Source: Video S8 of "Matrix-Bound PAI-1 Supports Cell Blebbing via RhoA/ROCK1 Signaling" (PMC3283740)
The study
The authors grow SW620 human colorectal cancer cells on surfaces coated with a single protein and ask how that surface affects cell shape and behaviour. The protein of interest is PAI-1 (plasminogen activator inhibitor type-1), which is abundant around aggressive tumours. In still images they sort cells into three shape classes: round, blebbing (with membrane bulges) and spindle-shaped.

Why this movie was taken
To follow individual living cells over time on immobilised PAI-1. The coating is PAI-1 14-1b, a mutant that stays active for a long time, normally used at 20 µg/cm² on glass in serum-free medium. The recording is from 16 h after seeding, at 37°C. It is a single greyscale transmitted-light view (the methods say phase-contrast, 40× objective) with no fluorescent marker. Images were captured every 2 min; the file has 80 frames and no printed clock. Scale bar 10 µm.

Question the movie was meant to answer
What does the shape and surface of each cell do over time on this coating, and does any cell's shape class stay the same or change?

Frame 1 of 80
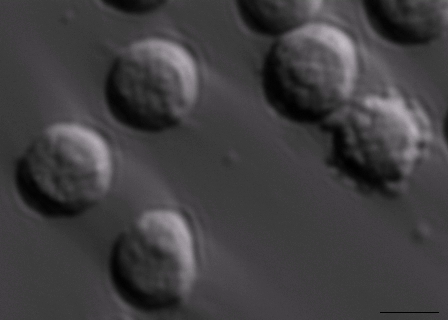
These are SW620 cells, a colorectal cancer line derived from a lymph-node metastasis, 16 h after seeding onto immobilised, long-lived PAI-1. A cell's shape reflects the balance between adhesion, which lets actin push the edge outward, and the actomyosin cortex, which pulls the cell into a ball. PAI-1 inhibits uPA and tPA and also binds vitronectin and LRP1; it is not a classical integrin ligand, so these cells probably hold on through weak or unconventional contacts. In other cells, high Rho/ROCK-driven tension makes the membrane bulge where it detaches from the cortex; actin then reassembles under the bleb and retracts it. The movie asks whether each shape is a lasting state or a passing one.

Most cells are now round, about 15 µm across, with smooth outlines and no spread lamella, so cortical tension apparently outweighs spreading. The lowest complete cell is asymmetric, with a broad shoulder set off by a notch, possibly one large bleb. One cell, touching a round neighbour, is covered in small, irregular knobs and belongs in the blebbing class. No cell is spindle-shaped. A still frame cannot separate cycling blebs from static projections or from early apoptosis; whether the knobs retract and the cell survives will help decide.

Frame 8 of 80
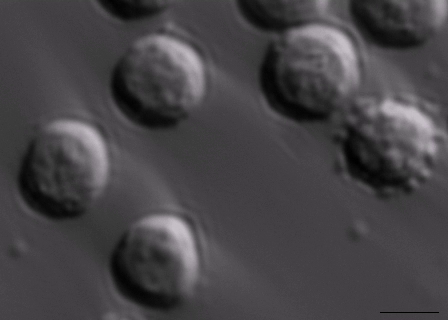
The blebbing cell keeps remodelling its surface while staying in its class. Over about 14 min its knobs change in number, size and position from one 2 min sample to the next, so they are not fixed projections. This fits repeated detachment of membrane from a tense cortex, followed by actomyosin reassembly and retraction. Blebs in other cells often complete a cycle in about a minute or two, so single ones cannot be followed here. The cell body neither shrinks nor breaks up, but apoptotic cells also bleb dynamically, so death is not yet excluded. Its contact with the round neighbour opens and closes, suggesting a loose attachment.

The round cells stay round but are not inert: the leftmost shows a faint fringe on one flank at about 4 min and the upper-left cell a couple of short spikes at about 6 min, all gone soon after, probably brief actin protrusions or small blebs. The lowest cell loses its notch within the first few minutes, briefly extends a small bump along its lower edge, then becomes more even. Its shoulder was therefore transient, probably a large bleb or a local cortical deformation. No cell spreads or elongates.

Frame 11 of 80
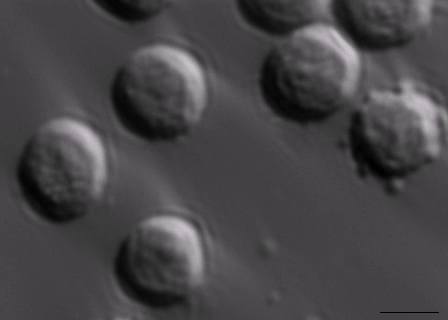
The blebbing cell is partly calming its surface. Over these 6 min the small knobs crowding its upper face give way to a smoother body, with fewer, uneven projections left mainly around the rim. Most blebs have therefore probably been retracted faster than new ones form, as the cortex re-forms beneath the membrane. A slight roll or focus change could also hide some. The cell keeps its size and stays in the blebbing class. Retraction without shrinkage favours a living, reversible process over late apoptosis, but one small body just off its edge could be a shed fragment or an out-of-focus bleb.

Its contact with the round neighbour opens, nearly closes through a small knob, then opens again. The upper-left round cell shifts about 2 µm and the top-right cell moves toward its neighbours, while others barely move, so these cells seem loosely held and able to roll or slide. The lowest cell briefly sharpens one lower corner but stays round.

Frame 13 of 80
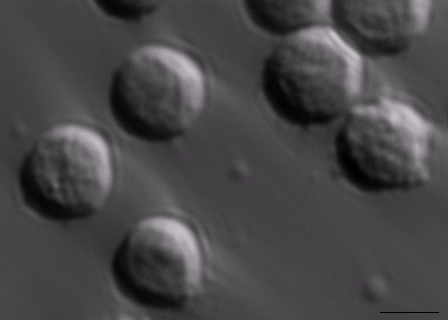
The blebbing cell swings from vigorous blebbing to a much quieter surface within one 2 min sample. Small knobs first crowd its outer and lower rim again, then nearly all are gone, leaving a wrinkled body with a few blunt points. The calming noted earlier was therefore a fluctuation, not a steady decline. Cortex probably re-formed under many blebs at once and pulled them in, the points being incompletely retracted membrane or new, stiffer protrusions. Some of the outermost knobs looked barely attached, so shedding of a few is possible. The body stays about 15 µm across and intact, which favours a living cell. It still belongs to the blebbing class, though near its border with round.

The same cell shifts about 3 µm and now keeps contact with its round neighbour over both intervals, consistent with weak anchorage. That neighbour's side facing the blebbing and top-right cells looks more angular, perhaps from crowding. The other cells remain round, with none spreading or elongating.

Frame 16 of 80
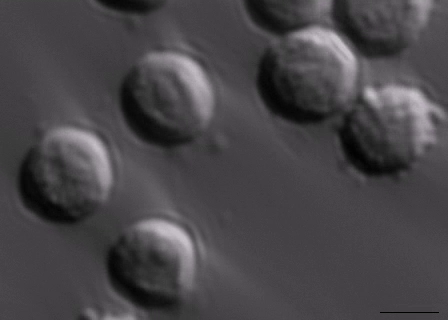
The blebbing cell resumes vigorous surface activity within one 2 min sample, so its quiet spell was a brief pause rather than a move into the round class. Projections first return around its lower and far rims, then the body smooths beneath one broad bump, and finally the protrusions concentrate on the side away from its round neighbour, with one large knob near that neighbour. This shifting pattern suggests local failure and repair of cortical attachment. Several far-side projections are narrow or finger-like, so some may be actin-supported protrusions or incompletely retracted blebs. The body stays intact and similar in size, again favouring a living cell without excluding early apoptosis.

The blebbing cell shifts about 2 µm and its contact loosens to a thin apparent bridge before the pair closes up again, supporting weak attachment. The upper-left round cell also shifts about 2 µm without spreading. The round neighbour's edge roughens slightly, then smooths, so it remains round. A knobby cell edge entering from below may belong to a second blebbing cell.

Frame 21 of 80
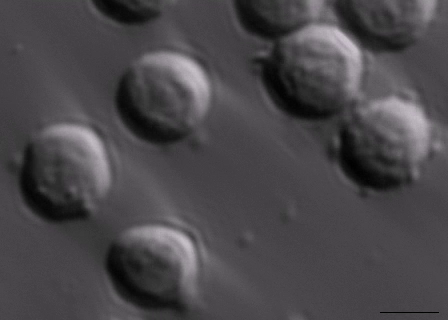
The formerly smooth cells become more active at their surfaces, and one patch now lasts for several samples. The blebbing cell's round neighbour gains a knobby tuft on its outer flank, away from the blebbing cell, within about 4 min, and it is still there, larger, at the end. The leftmost cell develops small knobs along its lower margin in the last two samples. The upper-left cell puts out a thin process that has mostly gone by the end. The lowest cell, after brief knobbing at one corner, becomes slightly oval and draws that corner into a short point, perhaps a local adhesion, though far from a spindle. These patches suggest local cortical weakening or actin-driven protrusion; adhering debris could mimic some of them.

The blebbing cell peaks with knobs around its rim, then smooths over about 6 min to scattered rim knobs on an intact, unshrunken body, another reversible lull. It moves about 2 µm away from its neighbour and stays joined by only a narrow contact. The knobby edge of the cell below slips back out of view within 2 min. A withdrawn bleb or a small shift of a cell centred outside the field would both do this, so it says little about how firmly that cell is attached.

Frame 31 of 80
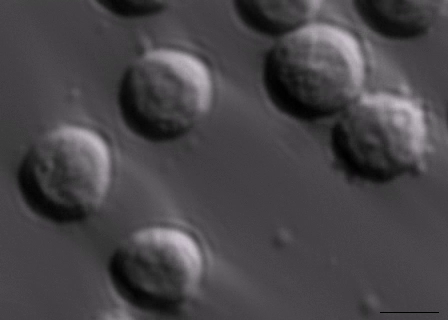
The small surface patches on the round cells prove reversible, while the blebbing cell stays active, so the two classes still hold after another 20 min. The round neighbour's flank tuft shrinks within about 4 min, partly returns, then disappears. This argues against fixed debris and fits local cortical failure and repair, or short-lived actin protrusions. The leftmost cell loses its marginal knobs, becomes slightly oval, then rounds up again. The lowest cell gradually withdraws its point, so any adhesion there did not support spreading. A short spike now on the upper-left cell is too new to classify.

The blebbing cell briefly extends a large outer knob, smooths, becomes knobby again, quiets, and ends wrinkled with a ragged rim and broad surface domes. Its body remains intact without clear shrinkage, favouring survival through repeated cortical repair. It moves about 2 µm and re-establishes closer contact with its neighbour, while the top-right cell drifts about 3–4 µm away, again suggesting weak anchorage. The cell edge below comes back at the same place, now as a smooth crescent, so that cell has stayed just outside the field and its knobs were also transient.

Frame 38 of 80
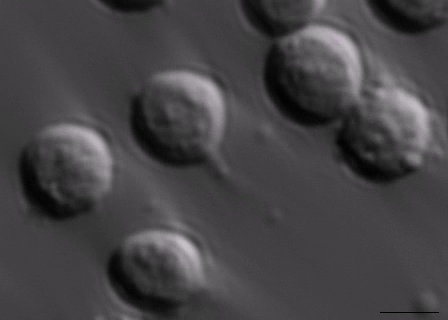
The upper-left cell is breaking its round symmetry and may be starting to polarise. Its earlier spike disappears within one 2 min sample, so it was transient. The cell then begins to shift, and a slender, faint process emerges from the opposite side, reaching about 7 µm within two samples. The process becomes indistinct for one sample, then returns thicker, with a stout part about 5 µm long and the body tapering into it. Over about 10 min the body moves roughly 5 µm toward it. A process on the leading side fits a protrusion that has found a hold and is pulling the cell, rather than a retraction fibre left behind. Drift or rolling remains possible. Actin probably supports the process, but the cell is not yet a spindle.

The blebbing cell goes through two more bouts of knobs, each followed by a calmer surface, and ends domed, intact and unshrunken. The leftmost and lowest cells form only small, passing marginal knobs. The lowest ends more oval but, like the others, does not spread.

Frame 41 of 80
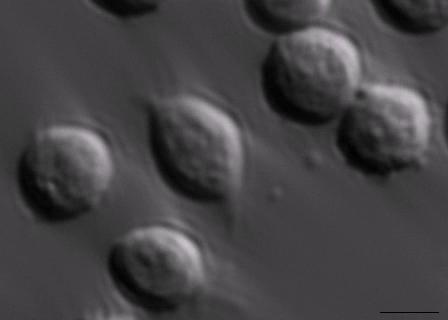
The upper-left cell is leaving the round class and becoming a short, bipolar spindle, the first clear class change here. The stout part of its leading process lengthens to about 9 µm in 2 min, then shortens into a broad taper and swings to a new angle as the body advances about 6 µm over the interval, fastest at first. A rear point, faint in the first sample and clear in the next, persists and draws the body into a lemon shape. The process lengthens in the same 2 min as the body's largest step, so which comes first is not resolved, but a cell stretched between a leading process and a rear point fits traction better than drift or rolling: actin probably extends the front, the tip grips, and actomyosin pulls the body forward. The rear point lies where the cell's edge was a few minutes ago, so it is probably a still-attached tail under tension. Adhesion has apparently overcome cortical rounding in this cell, without blebbing first.

The blebbing cell becomes knobby all round, then calms to an angular body with a ragged lower rim, its neighbour contact narrowing. The leftmost cell stays round. The lowest stays oval but ends with a thin, feathery veil at one end, probably a weak actin protrusion, without changing class.

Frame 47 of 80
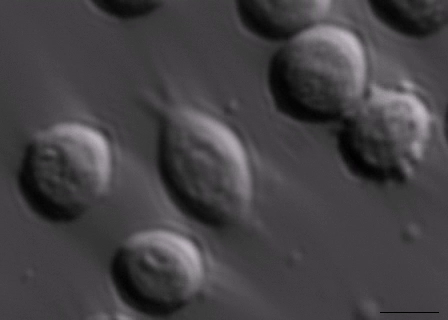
The elongated cell holds its short bipolar shape, so its change of class has now lasted at least 12 min. Its body advances about 3–4 µm, fastest in the first 2 min, while the broad front process shortens and blunts and a finer one then appears at a new angle. This suggests that the front repeatedly tests the surface and holds it only briefly. The rear point draws out into two thin strands from about 4 min on. The tip of one stays almost where the point began as the body moves away, which supports an anchored tail or retraction fibres. The second strand could instead be a new actin protrusion.

The blebbing cell stays knobby throughout, with only a partial lull about 8 min in. Its knobs regroup around the rim on an intact, unshrunken body, again favouring survival, while its contact with the round neighbour opens and is bridged by small projections.

The lowest cell briefly sharpens a corner, then rounds up; the leftmost loses a few marginal knobs and stays round.

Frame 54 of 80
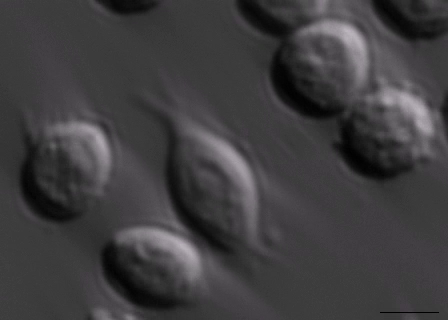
The elongated cell now looks like a true spindle and has stayed out of the round class for at least 26 min. Its body advances about 3–4 µm, mostly in the first few minutes, while the blunt front narrows and ends in a fine process. Its two rear strands behave differently. The one that began as the rear point lengthens as the body moves away while its tip stays in place, which favours an anchored tail or retraction fibre. The other, about 6 µm or more long, fades and sharpens between samples without clearly lengthening, so it could still be a protrusion sent rearward. Front pull against a held tail would stretch the cell this way.

The lowest cell goes from nearly round to a clear tilted oval, building over several samples. Adhesion may be starting to polarise it, but it has no stable process yet. The leftmost cell buds knobs on its upper left flank, and by the end that rim is flattened and bears fine spikes. These could be early blebbing or actin-based protrusions.

The blebbing cell briefly draws out a sharp corner, then its knobs regroup, ease and ring the rim again. It stays intact and in its class.

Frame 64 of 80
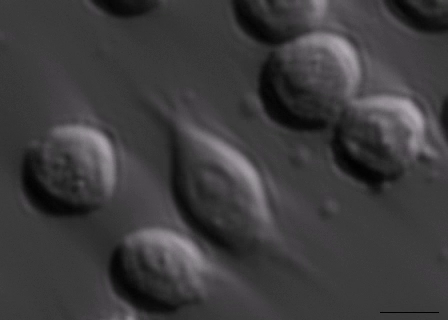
The spindle keeps its class for at least 46 min and builds a longer front, so the shape is lasting rather than a passing stretch. Its body advances only about 1–2 µm. The front is short at first, sends out a fine, faint process by about 12 min, and in the last samples carries a clearer one reaching roughly 8 µm ahead. At the rear, one strand keeps its tip in place, but the other shortens by about half within the first 4–6 min, leaving a short spur. That strand was thus either a rear protrusion now withdrawn or a fibre that let go; the cell stays stretched without its full length, so the remaining strand is the better candidate for a held tail. Renewed actin protrusion against it probably sustains the elongation, with little net traction.

The blebbing cell loses most knobs from its upper surface within about 4 min. Projections then recur mainly on its lower and outer rims, leaving a folded, angular body with an outer tuft. This longer partial lull suggests a better-attached cortex, but it is not yet a class change. The cell stays unshrunken. Small bodies drifting nearby could be shed fragments, though their source is unseen.

The leftmost cell loses its flattened, spiky rim within 4 min and rounds up. The lowest remains oval, now tapering at one end, without a definite process.

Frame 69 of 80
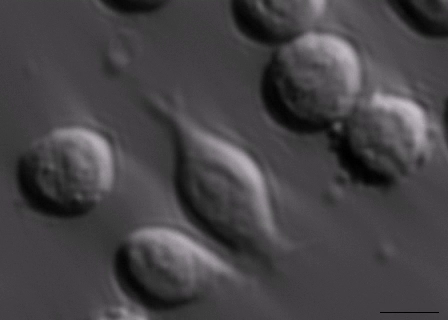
A second cell is now leaving the round class. The lowest cell stretches from an oval into a teardrop over about 10 min, as its tapered end builds into a broad process about 8 µm long, while the rounded rear shifts only about 1 µm. This gradual growth from one pole fits actin-driven protrusion gaining a hold and drawing the body out against cortical tension. With no rear process yet, the cell is a one-ended intermediate rather than a spindle, and it could still round up.

The established spindle keeps its class for at least 56 min, but its long front process shortens within about 4 min and ends as a short, angled point. The front hold was therefore temporary; the rear strands persist and the body hardly advances.

The blebbing cell ends its lull: knobs return along the lower rim within 2 min, briefly roughen the upper rim, then regroup below and beside its neighbour. Its body stays intact and unshrunken. The leftmost cell remains round.

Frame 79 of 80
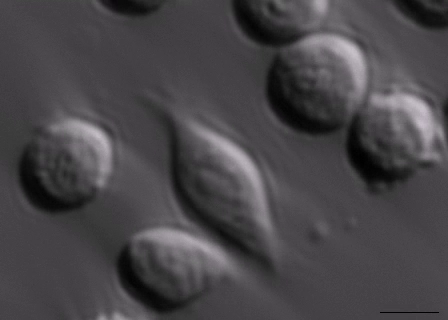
The shape classes hold over the last 20 min. The spindle has kept its class for at least 76 min while its front keeps turning over. Fine processes fan out within 4 min, one reaching about 6 µm at a new angle by 6 min, then withdraw over the next 4 min into a single broad point. The body barely advances, and the rear strands persist but end fainter, perhaps retracting or out of focus. Lasting polarity thus seems not to depend on any one protrusion: actin keeps probing while the held tail keeps the cell stretched.

The lowest cell remains a teardrop. Its taper shortens, lengthens beside the spindle, then shortens again, so it neither rounds up nor gains a second pole.

The blebbing cell repeats the cycle: knobs subside, its lower rim is nearly smooth at about 14 min, then is knobby 2 min later, ending with a lower cluster and outer tuft. Staying intact and unshrunken throughout makes late apoptosis unlikely. The leftmost cell makes only passing flank projections. In this field the only spindle arose from a round cell; the blebbing cell has not elongated.

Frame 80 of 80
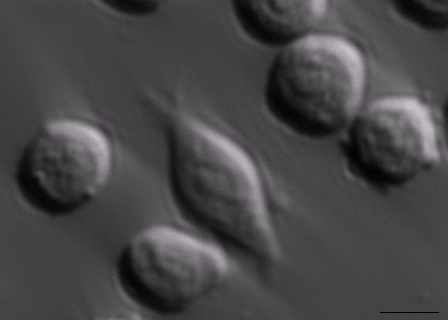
The three shape classes are all still present in the last 2 min, but the cells differ in how stable their shape is. The spindle keeps its class, now for at least 78 min. Both of its rear strands are distinct again, so their earlier fading was probably a focus effect rather than retraction, and an anchored tail still best explains the held shape. Its front stays a broad point with a faint veil at the tip, probably continued actin probing.

The lowest cell pulls its taper back to a blunt nose, leaving a short teardrop. Its hold at that pole is apparently weak against cortical tension, so its transition remains incomplete and may be reversing.

The blebbing cell relocates its activity again: the lower cluster subsides, the outer tuft shortens to a blunt corner, and new small projections appear on the lower flank below its neighbour. Its body is angular but intact and unshrunken after nearly 160 min, consistent with sustained non-apoptotic blebbing, though no death marker tests this. The leftmost cell stays round.

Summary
SW620 cells on PAI-1 balance adhesion and actin protrusion, which draw the cell out, against a contractile cortex, which rounds it. At 0 min, the complete cells are round except for one blebbing cell. That cell cycles between knobby and quieter surfaces until 158 min, probably by repeated detachment and repair of its cortex. It stays intact and unshrunken, so late apoptosis is unlikely. The edge of another cell at the lower border is knobby at some times and smooth at others.

Round cells form brief spikes and knobs from the first few minutes, with longer-lasting patches at about 30–60 min. The upper-left cell then extends a process on its leading side (from about 68–70 min), advances and gains a rear point, becoming a short spindle by 80 min. Its body moves roughly 14 µm between 74 and 126 min, then hardly advances. Its front repeatedly extends and withdraws. One rear strand keeps its tip in place to the end, while a second, first clear at 84 min, shortens by about half around 106–112 min. Traction against a held tail therefore probably maintains the shape. The lowest cell becomes a teardrop by 136 min, but its taper is blunt again at 158 min. The leftmost cell and the blebbing cell's round neighbour stay round.

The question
The movie answers partly. Cells on this coating follow different courses: some stay round with brief surface knobs (frames 1–80), one remains blebbing through bursts and lulls (1, 16, 38, 64, 80), and one changes clearly from round to spindle (38–41) and keeps that class to the end (64, 80). A second round cell elongates incompletely (69, 80). Neither elongating cell passed through sustained blebbing, and the blebbing cell never became a spindle.

Few cells, under three hours and no control surface mean the movie cannot give conversion rates, exclude slower changes or show that PAI-1 causes them. In the study's companion movie from 7 h on the same coating (Video S7), one cell elongates and then rounds up again, so a shape held here need not be permanent. Sampling every 2 min also misses individual bleb cycles.

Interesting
1. The spindle's two rear strands differ. One ends where the cell's rear edge lay at about 70 min, and its tip moves only about 1 µm from 78 to 158 min while the body advances, as expected of an anchored tail or retraction fibre. Fairly confident. The other appears within 2–4 min where no strand was visible, then shortens, so it may be a rearward protrusion. Moderately confident. Test: image membrane, F-actin and paxillin live, then sever each strand by laser and watch for recoil or rounding.

2. The blebbing cell has sudden lulls in which most knobs disappear within 2 min, then resumes, sometimes on another flank. Cortical tension or membrane–cortex attachment may fluctuate across the cell. Moderately confident in the pattern, less in the cause. Test: image every few seconds with myosin-II, ezrin and calcium reporters, with and without ROCK inhibition, plus a caspase reporter.

3. The lowest cell forms its taper beside the spindle, along a similar axis. Neighbour signals or oriented coating could guide it, but the cell was already oval earlier and had put out a feathery veil at that end by 80 min, before the spindle came alongside. Relief contrast may also favour that axis. Low confidence. Test: compare isolated and neighbouring cells, rotate the dish, and map labelled PAI-1.

